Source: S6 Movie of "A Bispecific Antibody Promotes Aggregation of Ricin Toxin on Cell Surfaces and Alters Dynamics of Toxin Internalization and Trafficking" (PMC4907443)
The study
The authors work on JJX12, a bispecific antibody made of two linked camelid single-domain antibodies, one binding ricin's enzymatic subunit (RTA) and the other its sugar-binding subunit (RTB). They test whether it changes how ricin enters and moves through cultured human cells, using binding assays, uptake inhibitors and imaging.

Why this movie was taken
It is one of a set following ricin alone, ricin with JJX12, or ricin with the control antibody JNA6 (two copies of the RTB binder). This is the JJX12 condition. Living A549 human lung epithelial cells were transiently transfected with RFP-Rab7a to label late endosomes (red), then given ricin-FITC (green) pre-mixed with JJX12; JJX12 itself is not coloured. The methods give 20 min at 37°C with toxin, then washing and imaging (60x objective). Single merged panel, 23 frames, no printed clock or scale bar. Stated total length is 90 min, so about 4 min per frame if evenly spaced. The authors note that total red signal far exceeds green, and they measured overlap on processed images.

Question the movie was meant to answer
Where does ricin go over time in cells when JJX12 is present, and how does its position relate to late endosomes?

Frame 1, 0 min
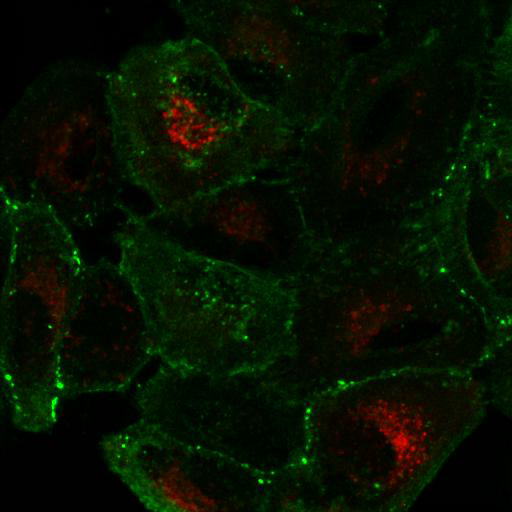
Ricin's RTB subunit grips galactose-bearing glycoproteins and glycolipids on these A549 lung epithelial cells, and the cells then internalise toxin and receptor together. From other work, early endosomes return much of the ricin to the surface or pass it to late endosomes and lysosomes. A small fraction travels back through the trans-Golgi network to the ER, from where RTA reaches the cytosol and inactivates ribosomes. JJX12 grips both subunits, and could link toxin molecules into larger complexes. The movie asks whether toxin carrying it enters and is sorted toward Rab7a compartments.

Because the cells met toxin for about 20 min before imaging, uptake has already begun. Much ricin still lines plasma membranes and cell-cell borders, where bright patches may be clustered toxin-antibody complexes or endocytic sites; this view cannot separate them. Two central cells also hold ricin puncta inside, probably early endosomes. Rab7a marks clustered late endosomes beside the nuclei, with expression varying widely, as transient transfection would give. In the brightest upper cell, ricin vesicles surround the Rab7a cluster but largely remain distinct from it, so most visible toxin has apparently not reached late endosomes. Weak ricin could be masked within strong Rab7a signal.

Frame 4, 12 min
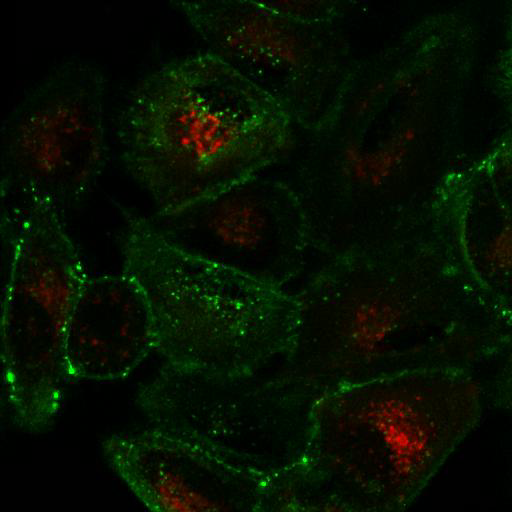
The cells keep moving ricin inward, so JJX12 is not preventing uptake. Intracellular ricin puncta become more numerous and distinct in the central cell, and they appear in the dim cell below it, which had almost none. In the top cell they gather beside the Rab7a cluster. Endosomes formed at the surface are probably being carried toward the cell centre by dynein on microtubules. In the bright upper cell, ricin vesicles now press against the nuclear side of a somewhat tighter Rab7a cluster, yet mostly stay separate: delivery to the same region, without clear entry into late endosomes. Borders remain strongly labelled, so internalisation is far from complete.

The cells also change shape. The upper cell progressively withdraws its outer edge, leaving ricin-coated strands that look like retraction fibres. A small cell at left rounds up within a sharp ricin-lined membrane, its Rab7a vesicles scattered; this could be mitotic rounding or loss of adhesion. Neither can be attributed to toxin action this early.

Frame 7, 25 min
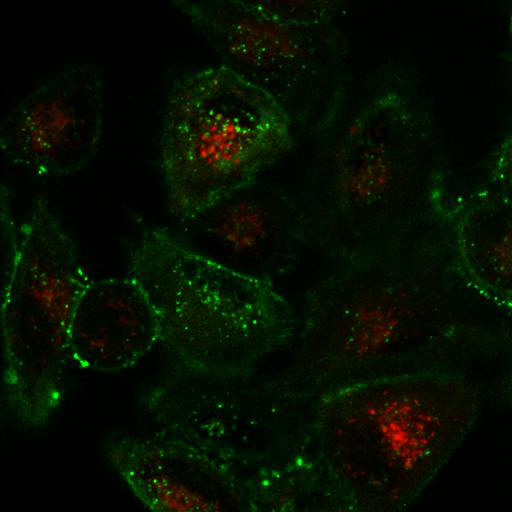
The cells are now bringing ricin into the territory of their late endosomes, a step beyond the arrival alongside it seen earlier. In the bright upper cell, ricin puncta still crowd the nuclear edge of the Rab7a cluster, but a few at that edge now carry both signals. In the top cell and the upper-left cell, puncta lie among the Rab7a vesicles. Early endosomes may be maturing or fusing with Rab7a compartments, although close-packed neighbours would look the same at this resolution. Most ricin in the upper cell remains separate.

Surface ricin declines along several borders, and the continuous line between the lower cells breaks into patches. Internal puncta stay bright, which favours internalisation over bleaching alone, though focus drift could contribute.

The upper cell's free edge retracts further, most sharply after 20 min. The rounded cell stays round, with ricin at its rim and almost none inside, so its uptake is probably low, as might be expected in mitosis.

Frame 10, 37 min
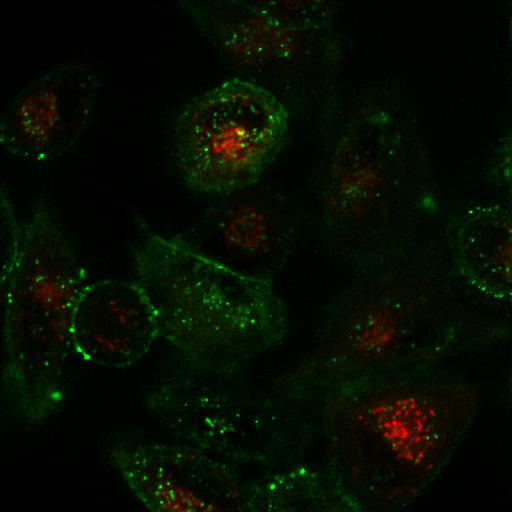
The cells are moving more ricin into late-endosome territory, and at one site in the bright upper cell fusion now looks likelier than chance packing. There, the few double-labelled spots at the nuclear edge of the Rab7a cluster strengthen from 29 min into a bright patch carrying both signals by 37 min. Early endosomes are probably maturing into, or fusing with, Rab7a compartments at that site. Across the rest of that cell, ricin overlaps Rab7a only slightly more than its crowding would predict, and many vesicles around the cluster still lack Rab7a. The upper-left cell roughly doubles its ricin puncta by 33 min, many within its Rab7a cluster. The lower-right cell, with strong Rab7a but little ricin, shows only a few puncta at its cluster's edge.

Ricin fades from that cell's upper border, while puncta appear inside the cell at the right edge, consistent with continued uptake. In the untransfected-looking cell at lower centre, ricin gathers near the nucleus; without Rab7a, late endosomes, recycling endosomes and Golgi cannot be distinguished.

The upper cell pulls in its trailing end, mostly after 33 min, and becomes compact. Its dark nuclear area persists, favouring detachment or contraction over mitosis. The earlier rounded cell remains undivided.

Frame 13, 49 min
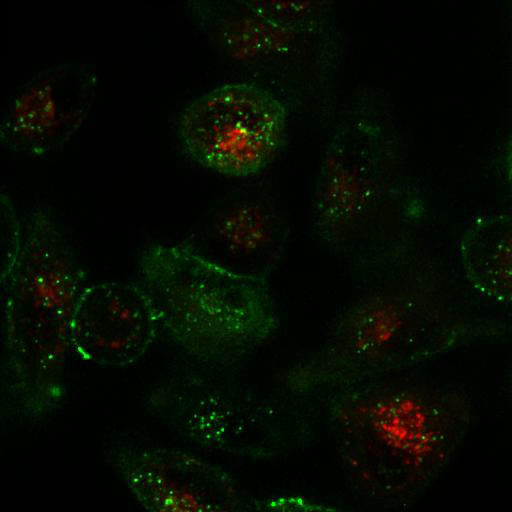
Late endosomes now hold or closely adjoin ricin in several cells. The double-labelled patch in the bright upper cell persists from 37 to 49 min, too long for a chance crossing of moving vesicles, so stable docking or fusion with Rab7a compartments is more likely. Many ricin puncta around that cluster still lack Rab7a, so sorting remains incomplete. In the dim cell just below, faint ricin spots strengthen within the Rab7a cluster by 45-49 min, and some coincide with Rab7a. The clearest new arrival is in the broad, flat cell to the right of the bright upper one, where a few puncta at 37 min become ten or more among its late endosomes by 45-49 min. Its weak Rab7a makes masking less of a concern. In the strongly Rab7a-labelled lower-right cell, ricin puncta also brighten around the cluster.

The rounded cell gains a few small puncta beneath its ricin-lined rim, so its uptake is slow rather than nearly absent; it has still not divided. The upper cell rounds further, and the central cell draws in its upper-left corner. Surface ricin keeps thinning in places, but clusters along a cell border at the bottom stay bright as that edge retracts, leaving a pool yet to enter.

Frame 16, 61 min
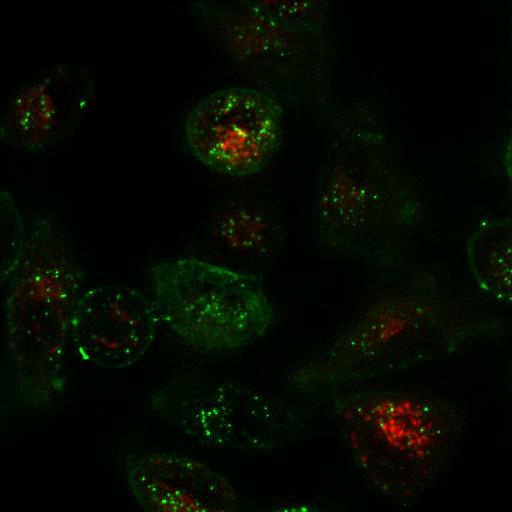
The cells continue to draw down surface ricin and concentrate it in perinuclear endosomes, increasingly among late endosomes. In the upper-left cell, ricin puncta brighten within the Rab7a cluster, and in the dim cell below the bright upper one, they grow distinct against its late endosomes, some carrying both signals. The bright upper cell keeps its double-labelled patch for a further 12 min, which supports stable docking or fusion, yet many surrounding ricin vesicles still lack Rab7a. The lower-right cell, slow so far, now gains several bright puncta at the edges of its strong Rab7a cluster, growing brighter from 53 min. Delivery there is therefore delayed rather than absent, and most of these puncta look like neighbours of late endosomes.

In the untransfected-looking cell, bright puncta rearrange into an arc, probably beside the nucleus; endosome clustering or fusion could explain this.

The rounded cell gains clearer internal puncta, some next to Rab7a, so slow uptake continues. It remains undivided and tethered to the central cell by a ricin-beaded strand, probably a retraction fibre. The ricin-rich border at the bottom leaves view as that cell's edge retracts, so its disappearance is not evidence of uptake.

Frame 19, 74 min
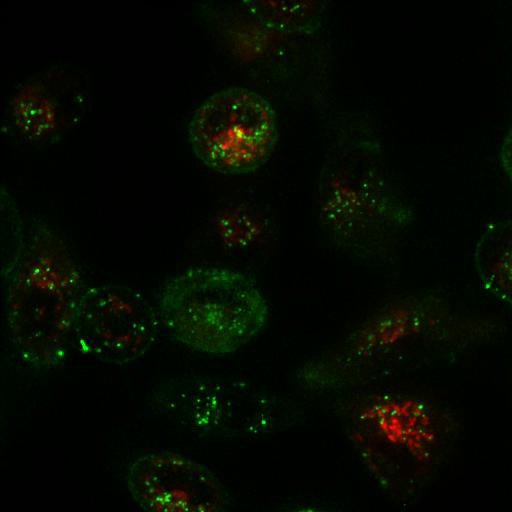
The cells keep delivering ricin to their late-endosome regions, including in cells that lagged. The lower-right cell, which had several bright puncta at its Rab7a cluster's edges by 61 min, adds more, chiefly along the cluster's upper part, by 74 min. The elongated cell above it also gains puncta beside its Rab7a vesicles. Most remain distinct, so this is approach or docking more clearly than entry. In the bright upper cell, the double-labelled patch has now lasted since 37 min, while many nearby puncta still lack Rab7a. Ricin covers more of its Rab7a cluster than before, but the shrinking cell also crowds both together, so this cannot be counted as new fusion.

The untransfected-looking cell's arc breaks into a looser group by 65 min, so it was a passing arrangement of mobile endosomes rather than evidence of fusion.

The central cell pulls in its upper-left corner, mostly by 70 min, and becomes oval, and the left-hand cell withdraws its lower end; adhesion loss or contraction is likely, but toxin and light stress cannot be separated here. The rounded cell remains undivided, gaining ricin puncta near its Rab7a vesicles. Its bright rim deposit persists, probably a surface aggregate that resists uptake.

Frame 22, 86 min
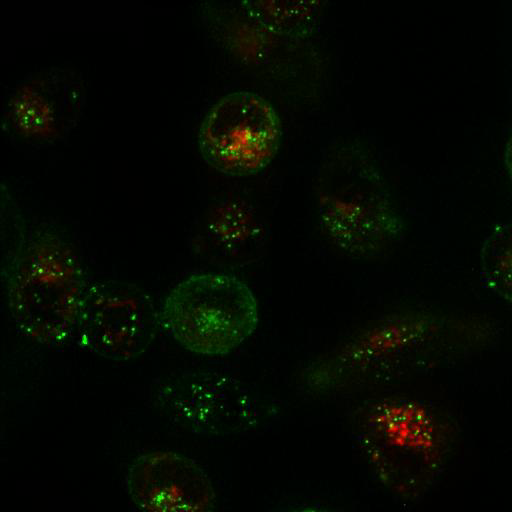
Ricin stays among and around the late endosomes, and the cells' contraction now does more than new delivery to bring the two together. In the lower-right cell, bright puncta are no more numerous than at 74 min and keep their places relative to the Rab7a cluster, mainly its upper part, while the cluster itself becomes about 8% narrower. The closer mixing there is therefore better explained by compaction than by ricin moving inward, and most puncta still look like separate neighbours. The dim cell below the bright upper one keeps its ricin within Rab7a territory. In the bright upper cell the double-labelled patch persists but is less intense, perhaps through bleaching, a change of focus as the cell rounds, or FITC quenching in acidic lumens.

The central cell rounds up and gathers internal ricin into a tighter juxtanuclear focus from 78 min, yet its membrane stays labelled. With little Rab7a there, Golgi and endosomes cannot be distinguished. The rounded cell remains undivided, and by 86 min its Rab7a vesicles and ricin puncta frame a dark central area, as they would an intact nucleus, which makes mitosis less likely. Its rim deposit shrinks after 78 min, so my suggestion that it resists uptake is now weaker, though focus could contribute.

Ricin with JJX12 therefore enters and reaches late-endosome regions; whether JJX12 redirects it needs the ricin-alone and JNA6 movies.

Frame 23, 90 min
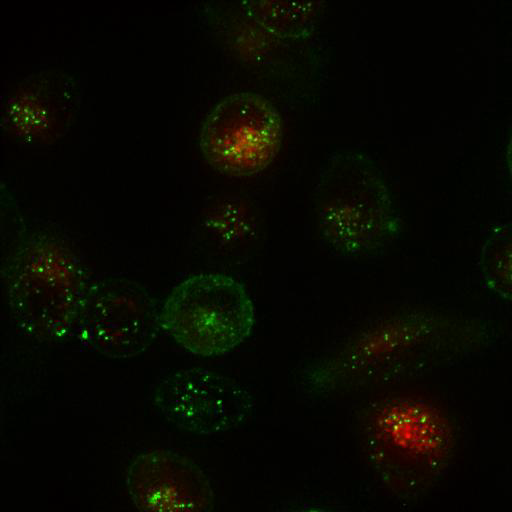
Ricin stays among the late endosomes in this last interval, and the cells show no clear new sorting step. In the lower-right cell, puncta remain scattered through the upper Rab7a cluster, most still distinct. The bright upper cell keeps its mixed ricin-Rab7a region, with separate ricin vesicles around it.

The Rab7a signal becomes hazier and stronger overall, and its background rises even where there are no cells, while ricin puncta stay as sharp as at 86 min. That points to a change in how the Rab7a channel was recorded or encoded rather than to late-endosome dispersal, and the apparently broader clusters and added overlap in this frame should not be read as expansion or fusion. The untransfected-looking cell's ricin-lined outline becomes complete and its tapered ends disappear, through further retraction or a small focus shift.

The central cell keeps both its labelled membrane and its juxtanuclear ricin focus, so surface toxin is still not exhausted after 90 min. The rounded cell ends undivided, almost 80 min after it became round and with its vesicles still arranged around a dark centre; adhesion loss now seems likelier than mitosis.

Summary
Ricin's RTB subunit binds surface galactose sugars. From other work, cells internalise it into early endosomes, then recycle it, send it toward lysosomes, or pass a little through the Golgi to the ER [PMC3202855]. Here ricin mixed with JJX12 still entered A549 cells. At 0 min it lined membranes and cell-cell borders, with puncta inside a few cells. By 12-25 min the cells had more internal puncta, gathering near the nucleus beside Rab7a late endosomes, probably by dynein transport. From 29-37 min the bright upper cell formed a patch carrying both signals, which lasted beyond 80 min and suggests stable docking or fusion at that site. Cells differed in pace: the upper-left cell gained puncta by 33 min, the dim cell below the bright one and the broad cell to its right by 45-49 min, and the lower-right cell gradually, with bright puncta from 53 min. Surface ricin fell in most cells but persisted on the central one. Meanwhile spread, touching cells retracted into compact, mostly separate ones.

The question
Partly answered. With JJX12 present, ricin moves from the surface into perinuclear vesicles and lies increasingly near late endosomes: the share of ricin puncta in Rab7a-rich regions rises from about 16% at 0 min to 59% at 61 min, then levels off. Arrival is not the same as entry. Of the puncta in those regions, those also carrying Rab7a stay at roughly 40-50%, and in the bright upper cell total overlap is little above what crowding predicts, apart from the lasting patch. Cell contraction adds to crowding, and blurred colour in the compressed video makes neighbours look double-labelled. The last frame's Rab7a signal is not comparable with earlier ones.

Ricin also reaches Rab7a regions in the ricin-alone and JNA6 movies, so arrival itself is not special to JJX12. In the ricin-alone movie the double-labelled share within those regions rises, from about 27% to 69%. One field per condition, with unequal Rab7a expression, cannot show that JJX12 caused this difference. In the companion JJX12 movie with a trans-Golgi label, ricin vesicles gather beside that marker but mostly stay separate. Antibodies to RTA delay ricin's exit from early and late endosomes in Vero cells and increase its build-up in lysosomes [PMC4779987], so a lysosome marker is the missing test here.

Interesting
1. Most cells retract and many round up over 90 min. Retraction also occurs in the ricin-alone and JNA6 movies, so it does not need JJX12. I am confident of the change, not its cause: light or temperature stress, lectin cross-linking of adhesion glycoproteins, or early toxicity all remain. Image cells without toxin, with JJX12 alone, and with RTB alone at matched light dose, and stain focal adhesions.

2. The central cell keeps a ricin-lined membrane and a hazy juxtanuclear focus, while the cell below it gathers discrete puncta and also shows little Rab7a. This may reflect different surface glycans, recycling or Golgi delivery. The difference is clear, but each type is one cell. Test with Golgi and Rab11 markers, and a surface quench or lactose wash to separate surface from internal ricin.

3. The lower-right cell, among the strongest for Rab7a, accumulates ricin slowly. Rab7a overexpression might alter traffic, this cell might have bound less toxin, or strong Rab7a may mask weak early puncta; my confidence is low. Plot ricin arrival against Rab7a level across many cells, and compare endogenously tagged Rab7a.

4. A related RTA-RTB bispecific, D10/B7, forms large toxin complexes in solution and reduces ricin attachment [PMC4053406]. JJX12 might do the same, but border patches here cannot show it, because bright patches also line borders in the ricin-alone movie. Compare patch brightness and bound ricin across conditions at matched dose.

